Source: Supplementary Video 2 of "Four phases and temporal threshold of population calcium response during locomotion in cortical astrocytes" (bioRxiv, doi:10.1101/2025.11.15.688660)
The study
The authors use two-photon imaging of astrocytes in layer 1 of the primary somatosensory cortex of awake, head-fixed male C57BL/6 mice on a freely rotating disk, and ask how individual calcium events make up the activity of the whole astrocyte population at rest and during running.

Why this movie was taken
It shows a recording around one running episode. Astrocytes express the calcium sensor GCaMP6f (AAV, gfaABC1D promoter). Left panel: ΔF/F, brighter when calcium rises above baseline, after motion correction and denoising. Right panel: the same field with detected active regions (ΔF/F above 15%), coloured as initial segments (green, no overlap with the previous frame), terminal segments (red, no overlap with the next frame) and middle segments (yellow, all others). The clock is in seconds; imaging was binned to 3.1 frames per second. The full imaging field is 550 × 550 µm. An unlabelled light-blue bar at lower right is probably running speed, but this is not stated.

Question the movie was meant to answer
Does astrocyte calcium activity change around a running episode, and if so when, where, and in what number and size of events?

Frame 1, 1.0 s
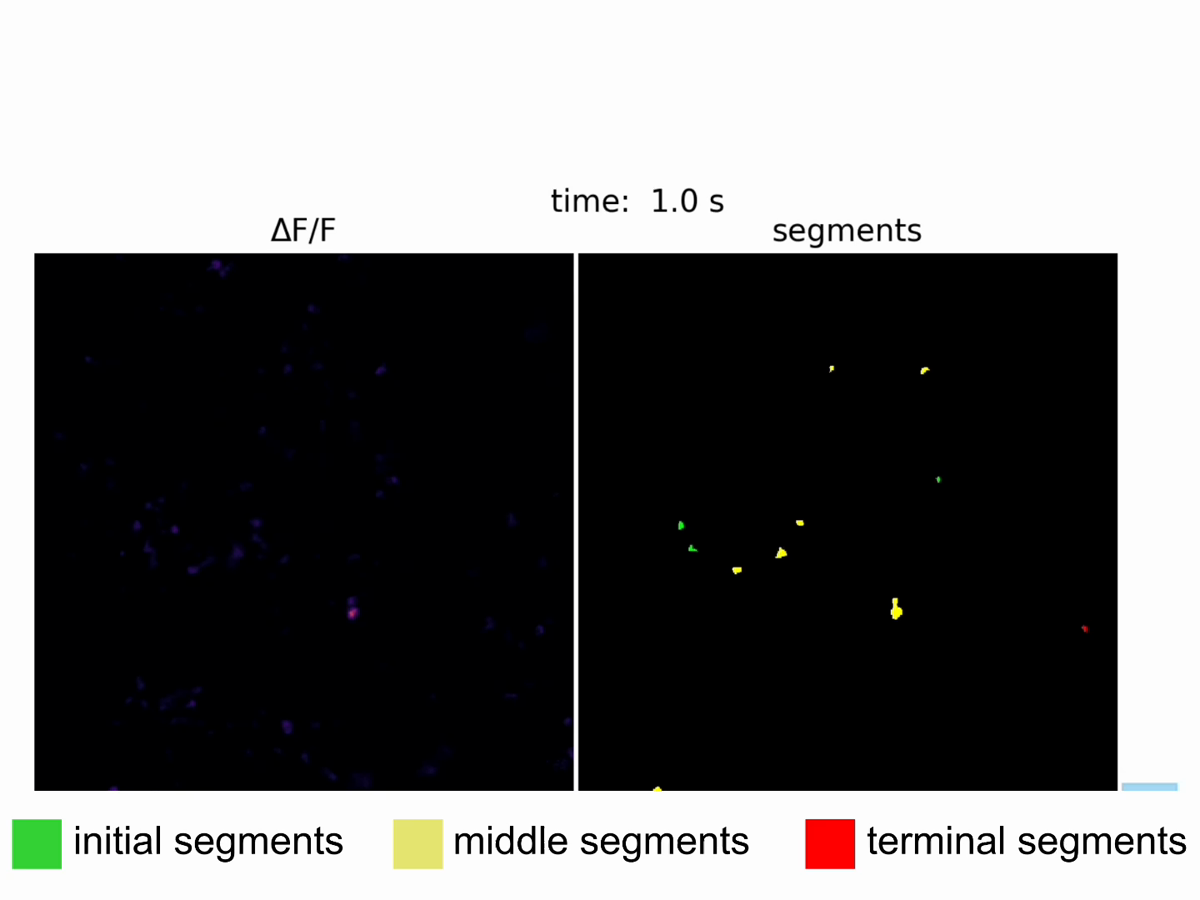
Layer 1 astrocytes tile the top of the cortex with largely separate bushy territories, their fine processes contacting synapses and their endfeet wrapping vessels. From other work, much of their calcium signalling comes from the endoplasmic reticulum through IP3 receptors, with smaller local events in processes also fed by calcium entry across the plasma membrane and by mitochondria. Running engages arousal systems, and noradrenaline from locus coeruleus axons, acting on astrocytic α1 receptors, is known to drive widespread calcium rises. The movie asks how such a population response is built from individual events.

At this moment the astrocytes are in a quiet, resting-like state: GCaMP6f reports only faint scattered rises, and about eleven small regions exceed the 15% threshold across a field that should hold many cells. Most are a few micrometres wide, the largest roughly 25 µm long, so calcium is probably rising in parts of processes rather than in whole cells. Seven are already under way, three are just starting and one is ending, so asynchronous local events are turning over independently. A loose cluster of them may belong to one astrocyte or to neighbours; cell borders are not visible. The bar beside the field is minimal, consistent with a stationary mouse if it shows speed.

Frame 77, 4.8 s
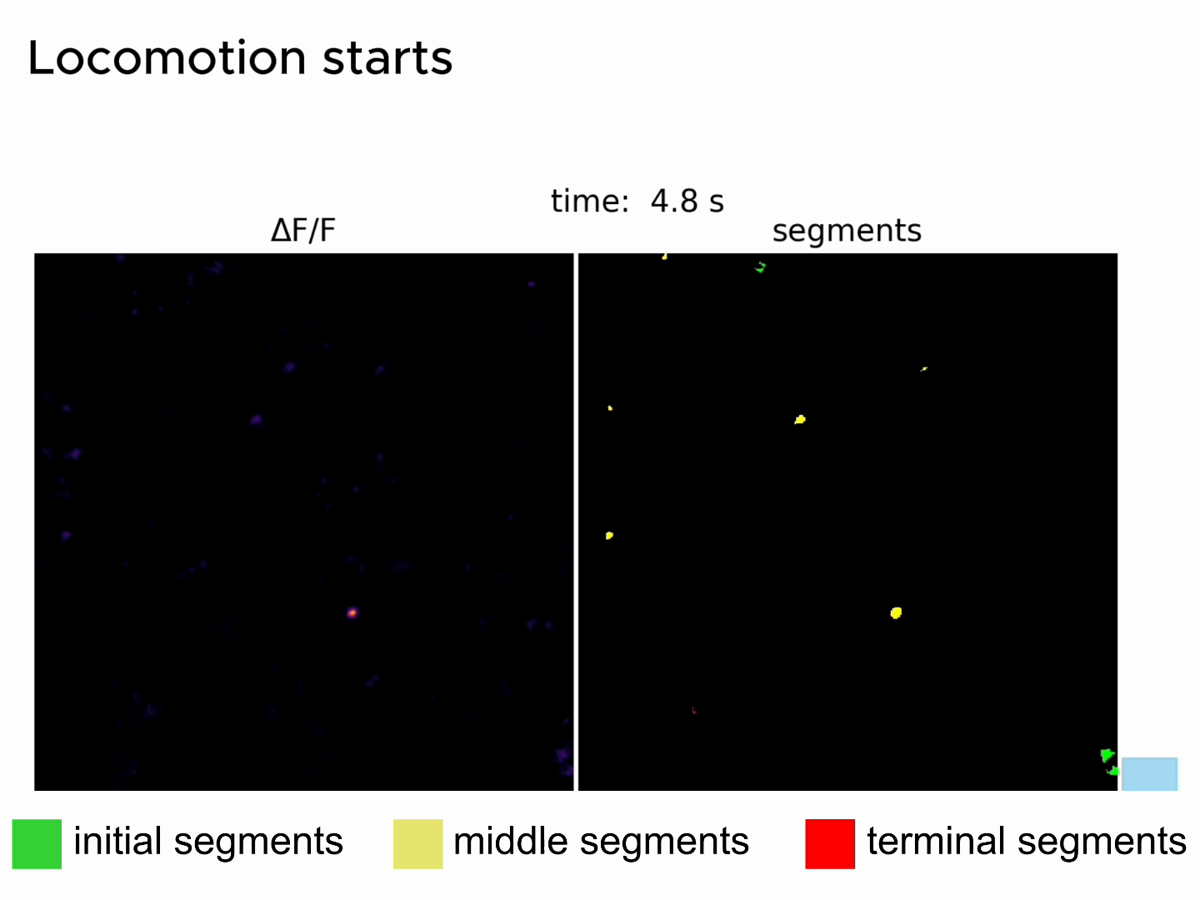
The mouse has just begun to run, but its astrocytes are still in their resting mode: about ten small regions are active, much as at 1.0 s. The bar stayed at or near zero through the labelled quiescence and has now risen with the locomotion label. In the authors' filmed recording of another field, the same bar rises when the mouse runs, so it very probably shows speed.

During quiescence, calcium events kept turning over locally. The loose cluster faded piecemeal and was gone by 2.6 s, while other sites rose and fell elsewhere, so no wave crossed the field. The largest resting event, a branched far-side site, reached only about 30 µm and lasted under two seconds. One compact spot, roughly 12 µm wide, stayed active throughout, perhaps a soma or endfoot with sustained release or entry. The corner site nearest the bar grew until about 2.9 s, ended around 3.6 s as a ring, and is now starting again in two pieces. Because it also fired at rest, this restart cannot be credited to running.

A lag would fit noradrenaline acting through Gq and IP3, which in other work takes seconds.

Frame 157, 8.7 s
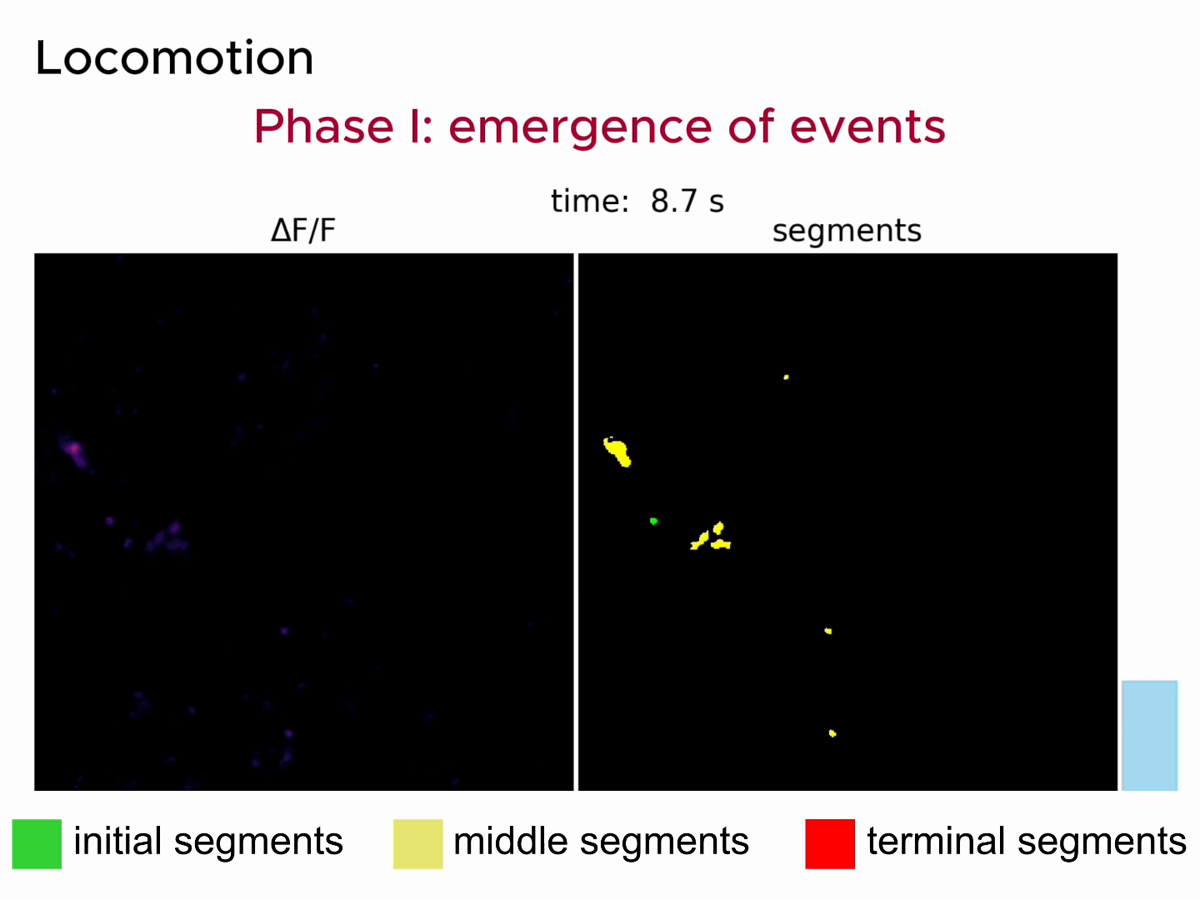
The astrocytes are only starting to respond: number has not risen above rest, but two events are now broader than any seen during quiescence, when the largest reached about 30 µm. Old activity wound down first. The long-lasting compact spot shrank and ended at about 6.8 s, the corner site was gone by 6.1 s, and only about five regions remained at 8.1 s. By 8.7 s there are nine or so. One began near 8.1 s and has grown to nearly 40 µm. Over 100 µm away, a site that fired as a single spot from 6.8 to 7.8 s and was below threshold at 8.1 s has returned as several pieces spanning about 45 µm. Calcium is thus probably engaging several branches of an astrocyte, perhaps through IP3-driven release, though cell borders remain unseen.

The 4.8 s start was a brief movement: the bar fell to zero by 6.1 s, then rose again from 6.8 s, with a dip at 8.4 s, as the locomotion label returned. Broadening therefore follows sustained running by about 1-2 s, compatible with noradrenaline but not proof of it.

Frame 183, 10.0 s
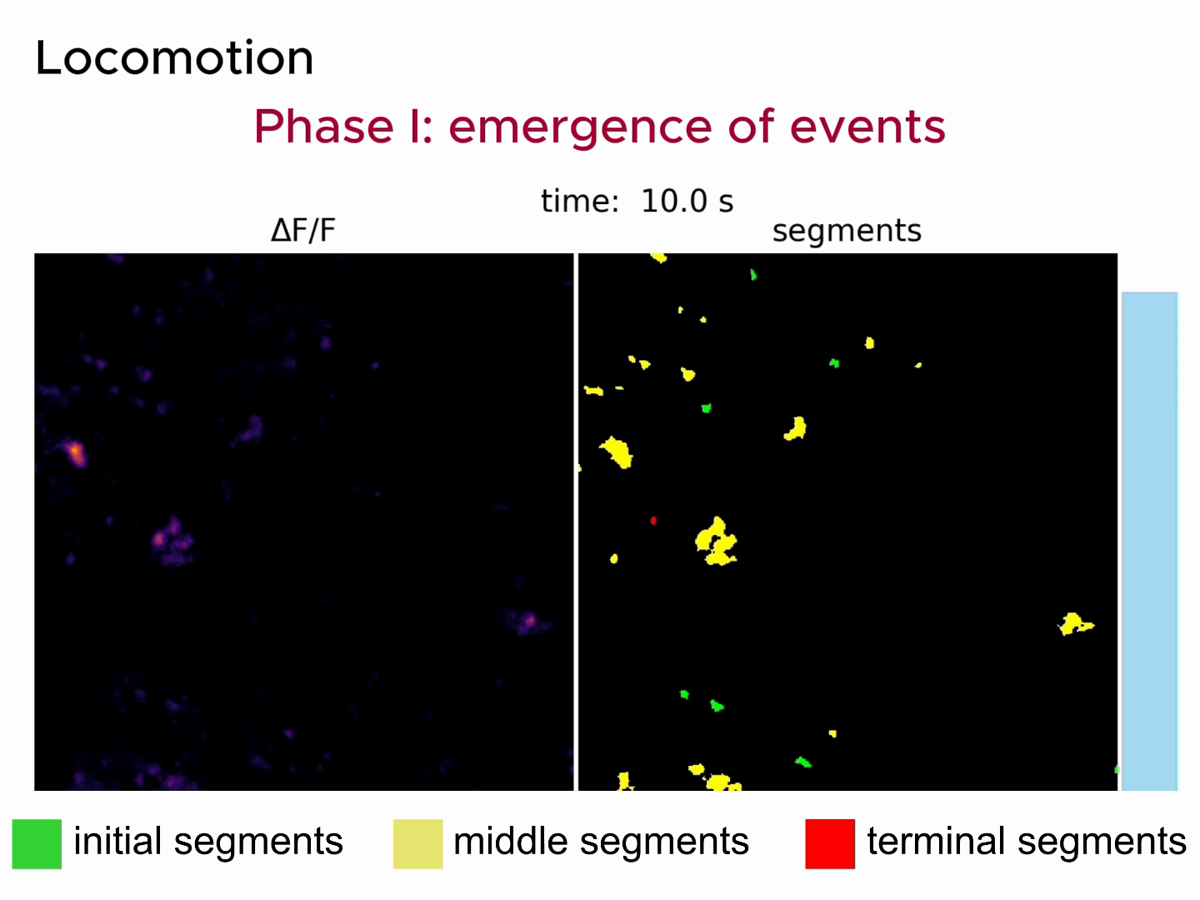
The astrocyte population has now entered its response: active regions rise from about eight to nearly thirty in 1.3 s, with seven just starting and only one ending. Initiation is outpacing termination, so events accumulate. They appear at separate sites rather than along an advancing front, which suggests a shared signal reaching many astrocytes, each crossing threshold in its own time, more than cell-to-cell spread. Much of the field is still silent, perhaps from differing sensitivity or GCaMP6f expression.

Local events also grow. Two small spots at 9.7 s became a patch about 35 µm wide by 10.0 s, and the branched site filled in to roughly 50 µm, as if calcium-sensitive IP3 receptors were recruiting neighbouring stores. The earliest broad event barely widened but brightened strongly, so calcium can climb within an already active compartment.

The bar peaked at 9.7 s, about 3 s into sustained running, a lag still compatible with noradrenaline. Residual brain movement fits less well, since many sites persist and grow.

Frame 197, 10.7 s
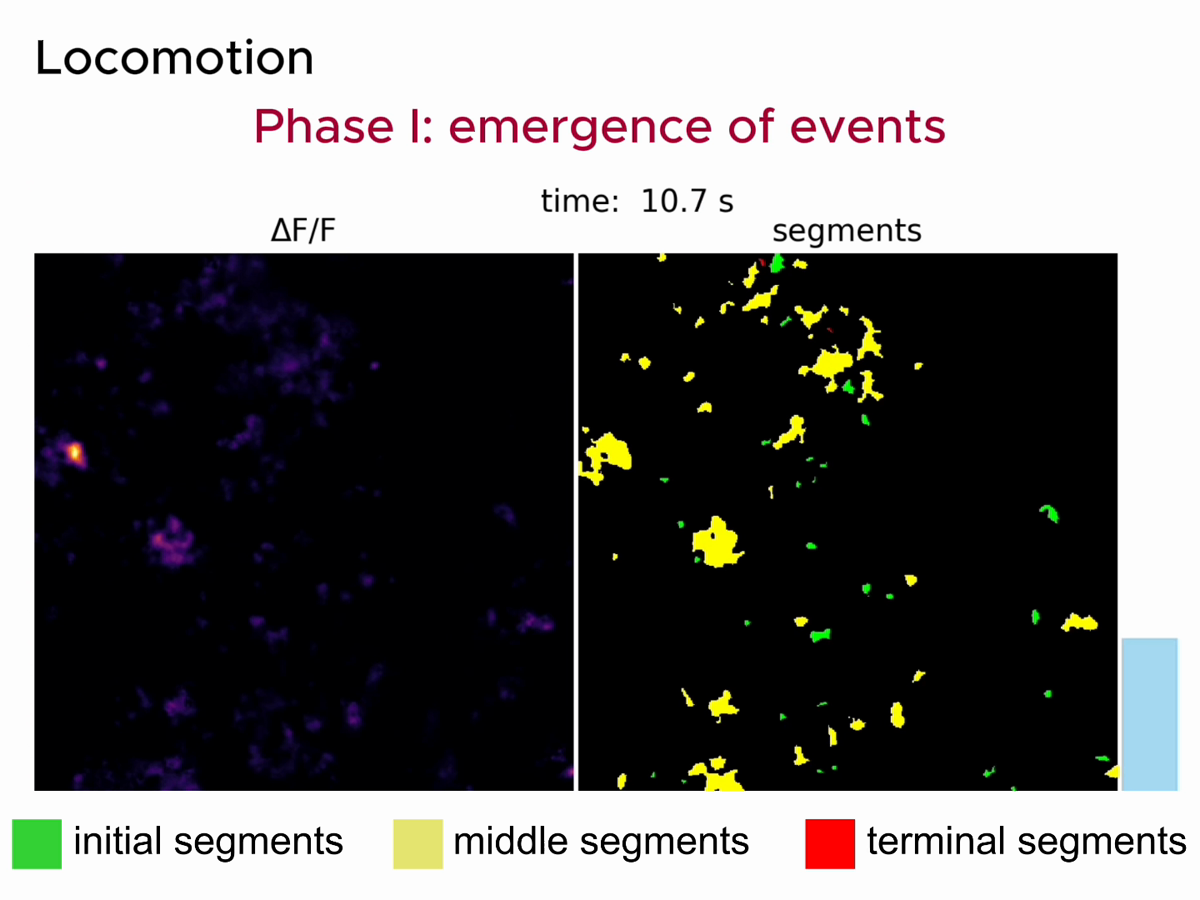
Recruitment accelerates across the astrocyte population: active regions rise from about thirty to seventy in 0.7 s, with nearly thirty just starting and only a couple ending. Many starts are tiny and may not last, but they now reach previously silent central and far-side tissue.

The strongest recruitment spans about 150 µm, probably several astrocytes. Scattered starts appear there by 10.3 s, then enlarge and partly merge by 10.7 s. Astrocyte waves in other work travel at roughly 10-20 µm/s (PMC5640625), too slow to link these sites in a third of a second, so a shared input fits better, followed by local amplification from stores.

The earliest broad event now widens to over 50 µm around its brightening core, perhaps as calcium release spreads into neighbouring processes. One patch across the field dims and thins, so compartments still keep their own timing.

The bar has dropped to under a third of full height, so if it shows speed, astrocytes keep recruiting as running slows, as delayed Gq-IP3 signalling would allow.

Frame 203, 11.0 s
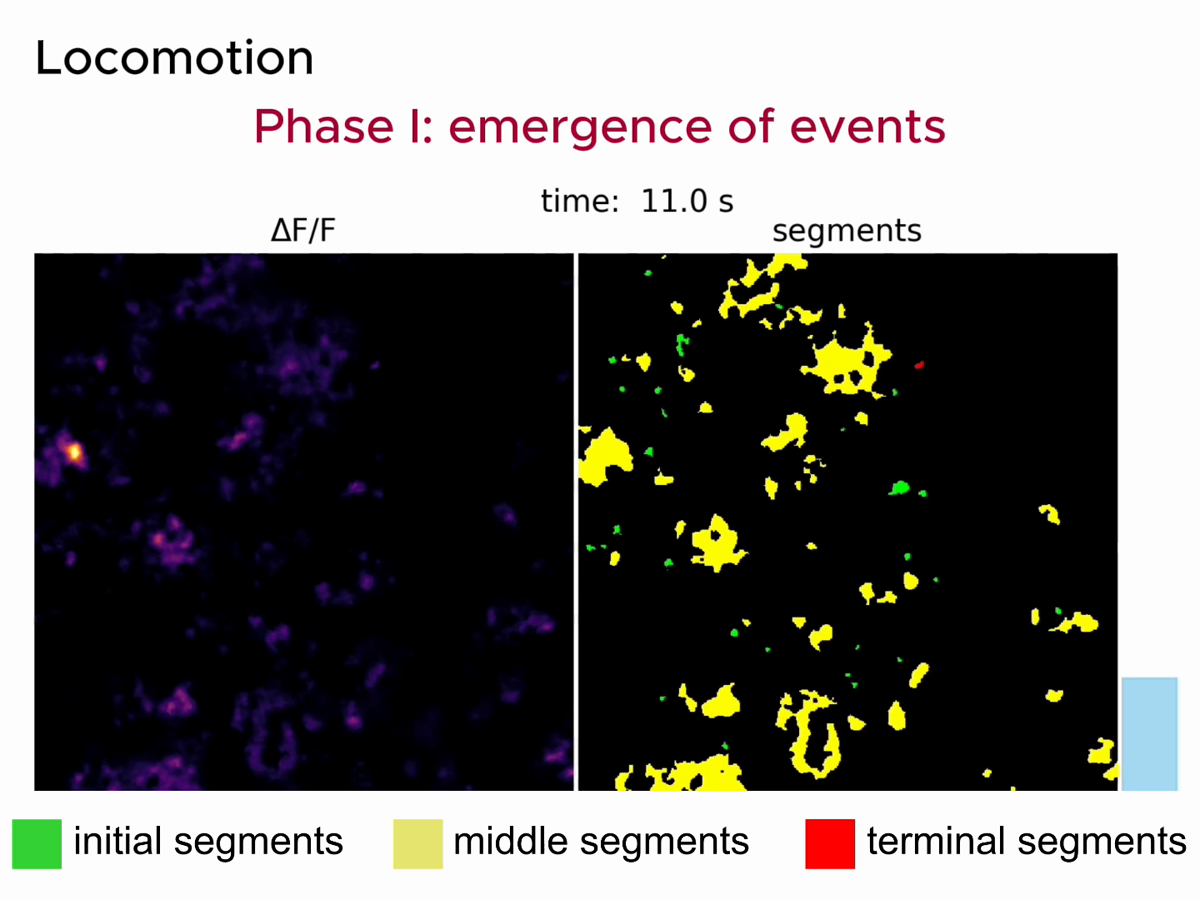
The astrocytes are opening new sites and enlarging old ones at once, with enlargement supplying most of the newly active tissue. Active area nearly doubles in 0.3 s, from about 4 to 8% of the field, and only about a tenth of the gain lies in sites that have just started. Many sites that started at 10.7 s have persisted and grown, so they were the leading edge of real rises. About two dozen more are starting, almost as many as before, against one clear ending.

In the strongest region, branched pieces have fused into a patch nearly 100 µm wide that still encloses silent gaps, and activity along the field edge has joined into a band of about 100 µm. Near it, scattered spots have linked within 0.3 s into a loop about 50 µm across. The loop was already faintly elevated, so many compartments probably crossed 15% together rather than a wave running around it. It may be endfeet encircling a vessel or processes around a quiet core; without a vessel marker these cannot be separated.

The hottest core barely changes while its surrounding patch fills in. The bar falls to about a fifth, so recruitment continues to outlast peak running, and the far side remains sparse.

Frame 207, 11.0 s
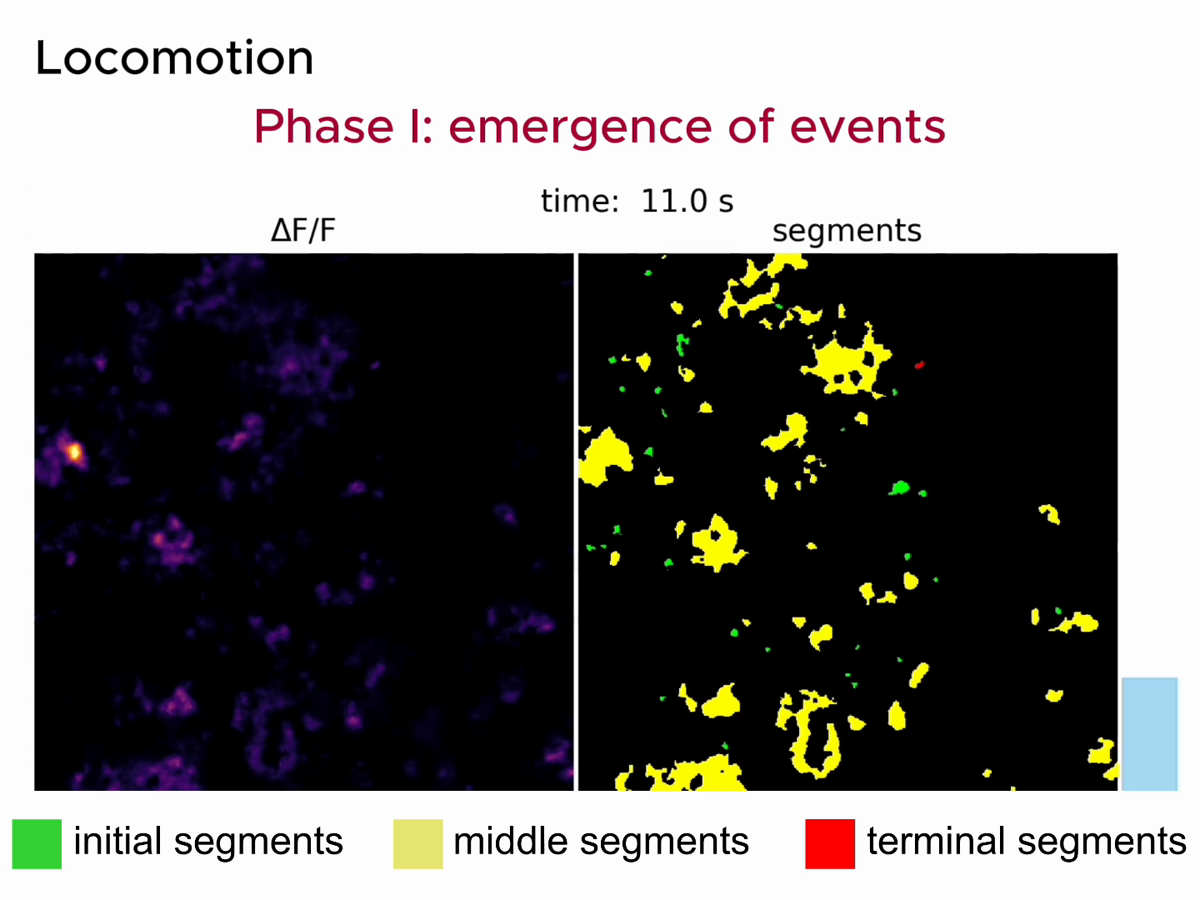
The astrocytes have not been observed any further: the clock stays at 11.0 s and every active region is identical, so the movie is holding one recorded moment. The stillness is not a calcium plateau, and it says nothing about how long the events last.

The held moment carries the authors' label for a first phase, the emergence of events, and the balance of events fits it: about two dozen sites are just crossing threshold and only one small site is ending. Starts are nearly as numerous as at 10.7 s, so initiation has not yet slowed even though enlargement adds more tissue. A shared arousal signal is probably still bringing new compartments to threshold while store release enlarges those already active. Whether the large patches merge further or start to break up cannot be judged until the recording advances.

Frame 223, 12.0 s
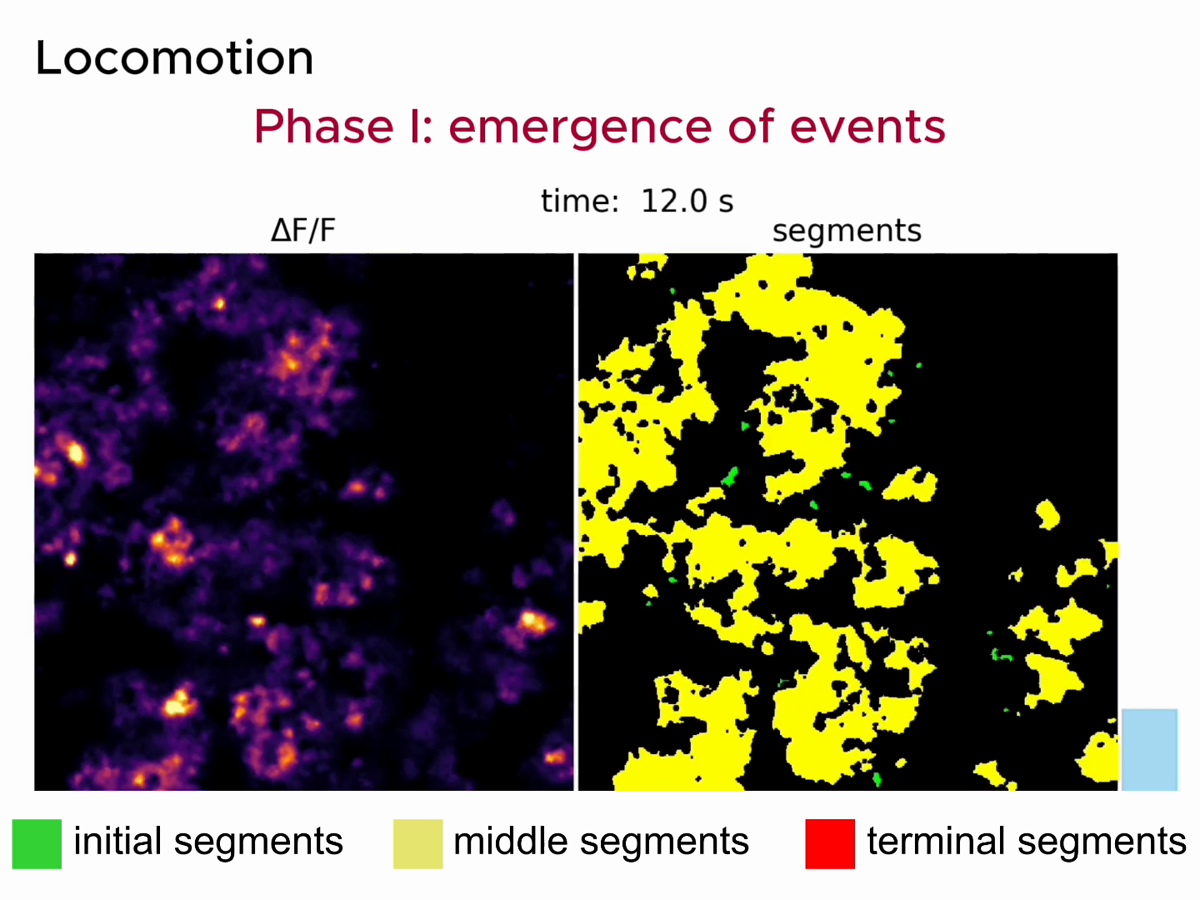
The astrocyte population now passes from many separate events to a few very large ones. Active tissue expands from under a tenth to roughly a third of the field in one second. The number of distinct regions peaks at about eighty at 11.0-11.3 s and then falls to about forty-five because neighbours fuse. Only about fifteen tiny starts and no clear endings are visible, so growth now dominates over initiation.

The upper network spans over 300 µm, much wider than a typical astrocyte territory (about 50 µm), so several cells are probably active together. New sites appeared in gaps between patches at 11.3 s, and links formed by 11.6 s, which suggests a shared drive plus local store release rather than one travelling wave. Fusion at threshold does not prove calcium passes between cells.

Several hot cores also brighten. The loop's interior crossed 15% by 11.6 s but is still only about half as bright as its rim, so it may be a late-recruited core, or a lumen crossed by out-of-focus signal. A nearby hollow and much of the far side stay silent, perhaps from a vessel, weak expression or low sensitivity. The bar stays low after falling to about a seventh of full height, so the response is still building although running has apparently slowed.

